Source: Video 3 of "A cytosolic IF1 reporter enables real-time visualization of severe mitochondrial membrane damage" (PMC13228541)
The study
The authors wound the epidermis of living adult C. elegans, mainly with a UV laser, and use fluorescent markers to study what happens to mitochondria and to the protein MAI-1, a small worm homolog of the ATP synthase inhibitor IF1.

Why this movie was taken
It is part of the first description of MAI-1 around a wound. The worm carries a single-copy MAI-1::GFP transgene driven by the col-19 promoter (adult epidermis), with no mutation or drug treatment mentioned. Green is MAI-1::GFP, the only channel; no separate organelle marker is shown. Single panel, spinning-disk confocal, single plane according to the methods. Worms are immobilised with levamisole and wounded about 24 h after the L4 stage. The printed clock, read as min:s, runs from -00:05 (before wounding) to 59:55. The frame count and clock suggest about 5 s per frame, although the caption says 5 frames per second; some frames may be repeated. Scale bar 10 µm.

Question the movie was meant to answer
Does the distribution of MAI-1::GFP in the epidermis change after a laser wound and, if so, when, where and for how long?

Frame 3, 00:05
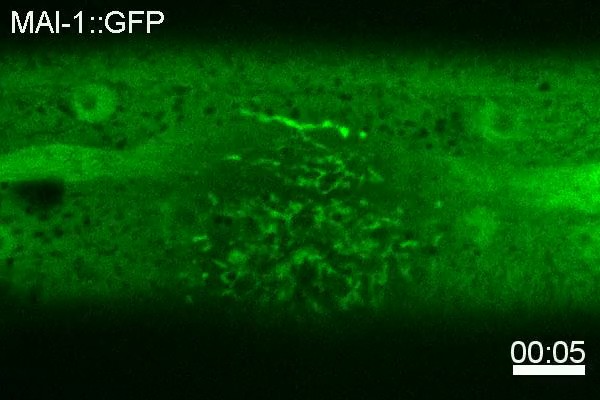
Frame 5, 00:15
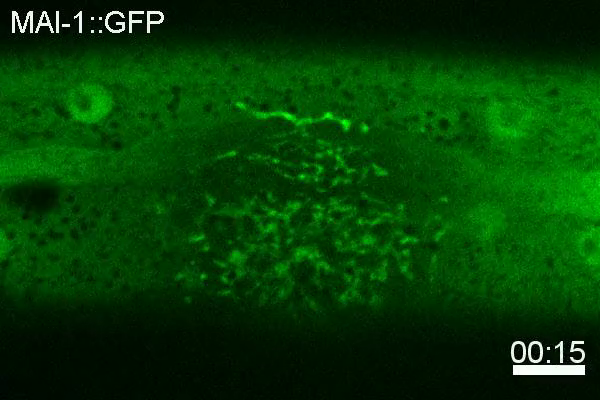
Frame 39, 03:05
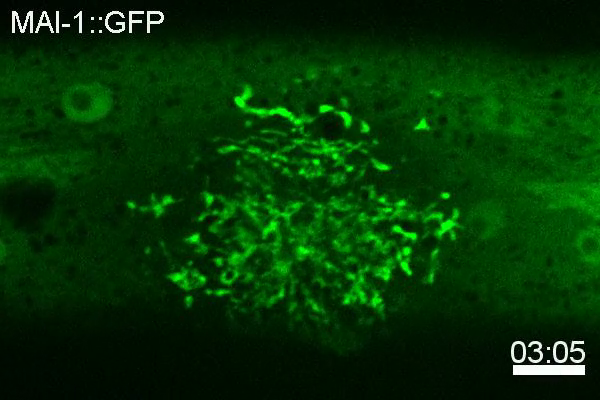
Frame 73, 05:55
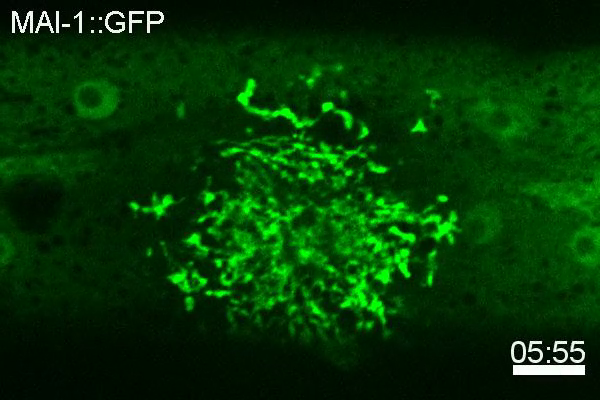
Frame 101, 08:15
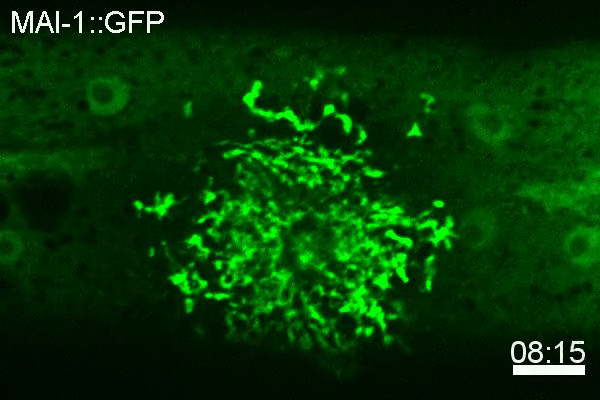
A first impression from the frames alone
MAI-1 capture has a sharp, nearly all-or-none edge, while small round dark profiles lie unlabelled just outside it. Seen: by frame 3, round dark spots that exclude MAI-1 appear in hyp7 around the wound. Organelles inside a zone of about 45 µm become strongly positive, with few intermediates at the edge, and the split lasts to frame 721. Inference: if the dark spots are mitochondria, rounding alone does not recruit MAI-1. A second condition with a threshold, such as lasting depolarisation, membrane permeabilisation or matrix acidification, may set the edge. Alternative: some dark spots are vesicles or lipid droplets, since some existed before wounding.

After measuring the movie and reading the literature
Damage reporter marks only mitochondria that never recover
Around a laser wound in worm skin, a cytosolic protein loads onto mitochondria near the hole and leaves the rounded ones outside unlabelled, a split the source paper already reports and attributes to irreversible membrane damage.

When the worm epidermis is wounded by laser, mitochondria near the hole fill with the cytosolic protein MAI-1, while others further out round up and stay empty. The first reader inferred this from a single-channel movie. The core is right and is a main claim of the source paper.

What did not hold comes first. The edge is not sharp from frame 3: in Video 4 at 5 s, 27 of 136 tracked mitochondrial positions are intermediate, and label declines with distance. Video 3 cannot identify the dark profiles: my counts barely exceeded noise controls and some profiles predate the wound.

Video 4 settles their identity. With TOMM-20 marking outer membranes, round rings around the zone exclude MAI-1. At the end 74 of 136 positions are labelled, 56 unlabelled and 6 between; among 80 well-tracked ones, 48, 28 and 4, and none reversed. Clipping exaggerates the contrast but does not create it, since two classes exist at 20 s. The split appears in 4 of 4 opened movies with an IF1-family probe, weakly in one panel of Video 5.

The inference that rounding alone does not recruit MAI-1 is supported. In Video 6 one field loses and regains potential, rounds up and never takes MAI-1, while the other stays depolarised and fills. In Video 7 two arrowed mitochondria split the same way. Fig. S2D shows round mitochondria that keep a matrix protein and lack MAI-1, beside tubules with the reverse. FCCP, rotenone and oligomycin remove potential without recruitment. Lasting depolarisation therefore accompanies labelling but is not sufficient. That a breached inner membrane exposes ATP synthase is the paper's model; it is not tested in Video 3. Acidification and calcium are untested here.

An earlier paper described the outer population of reversibly fragmented mitochondria. What I did not find in print is the timing at the margin. Labelled mitochondria at 14 µm or more reach half their own final level at a median of 55 s (n=15), against 10 s inside 12 µm (n=51); with an unclipped reference, 25 s against 5 s. But only 6 of 15 began below cytosol level, four were poorly tracked, the total span in Video 3 does not grow, and this is one animal in compressed video. It may be delayed failure or slow filling. It is a lead, not a result.

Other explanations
1. Loss of potential alone sets the edge (about 3%). For: labelled mitochondria lack TMRE. Against: transient loss in Videos 6 and 7, and three drugs, do not recruit MAI-1.
2. Rounding recruits MAI-1 (about 1%). Against: TOMM-20 rings stay unlabelled and many labelled mitochondria remain tubular. Component shape at 295 s: median eccentricity 0.72 unlabelled (n=35), 0.87 labelled (n=27), though touching mitochondria merge.
3. Dark spots are vesicles or lipid droplets: true of some in Video 3, fraction unknown; not true of the TOMM-20 rings in Video 4.
4. Display clipping creates the all-or-none look (about 5% as main cause). For: 16% clipped at the end. Against: two classes at 20 s. Clipping does exaggerate it.
5. Matrix acidification or calcium is the threshold variable (about 10% as a contributing step). For: IF1 action is pH dependent (abstract only, PMC12238618). Against: FCCP, expected to acidify the matrix (established knowledge), does not recruit. Not measured.
6. Depletion of cytosolic MAI-1 hides weak labelling outside (about 5%). For: cytosol signal falls. Against: at 15-18 µm 9 labelled and 10 unlabelled peaks coexist.

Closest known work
Nearest: PMC13228541 (source, opened): the same split, with TMRE, TOMM-20 and matrix markers and drug controls. Left over: only the distance and onset profile at the margin, from one movie.
PMC7044169 (opened in passages): laser destroys the local network in seconds and mitochondria within 50-70 µm fragment to spherical or oval shapes over 5-10 min, via calcium and MIRO-1; no IF1 probe.
PMC5568743 (opened in passages): MAI-1 cytoplasmic and nuclear, MAI-2 mitochondrial; no wounds in passages read.
PMC13655164 (opened in passages): wound-induced mitochondrial calcium uptake; no MAI-1 passage returned.
PMC12238618 (abstract only): pH-dependent If1 inhibition.

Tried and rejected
Dark-spot counts in Video 3: no excess over noise at one scale, small inconsistent rise with a weak positive control at another; not used as proof. Fixed-threshold half-distance in Video 4 is open to a brightening artefact, so own-half-level onset was run; the order survived but the margin delay shrank from 55 s to 25 s with the unclipped reference. Shape in Video 5 failed because channels are merged in one panel. X-span in Video 3 shows no outward growth, 48.9 to 46.7 µm, which does not support the edge shift; early masks include nuclei and seam boundaries.

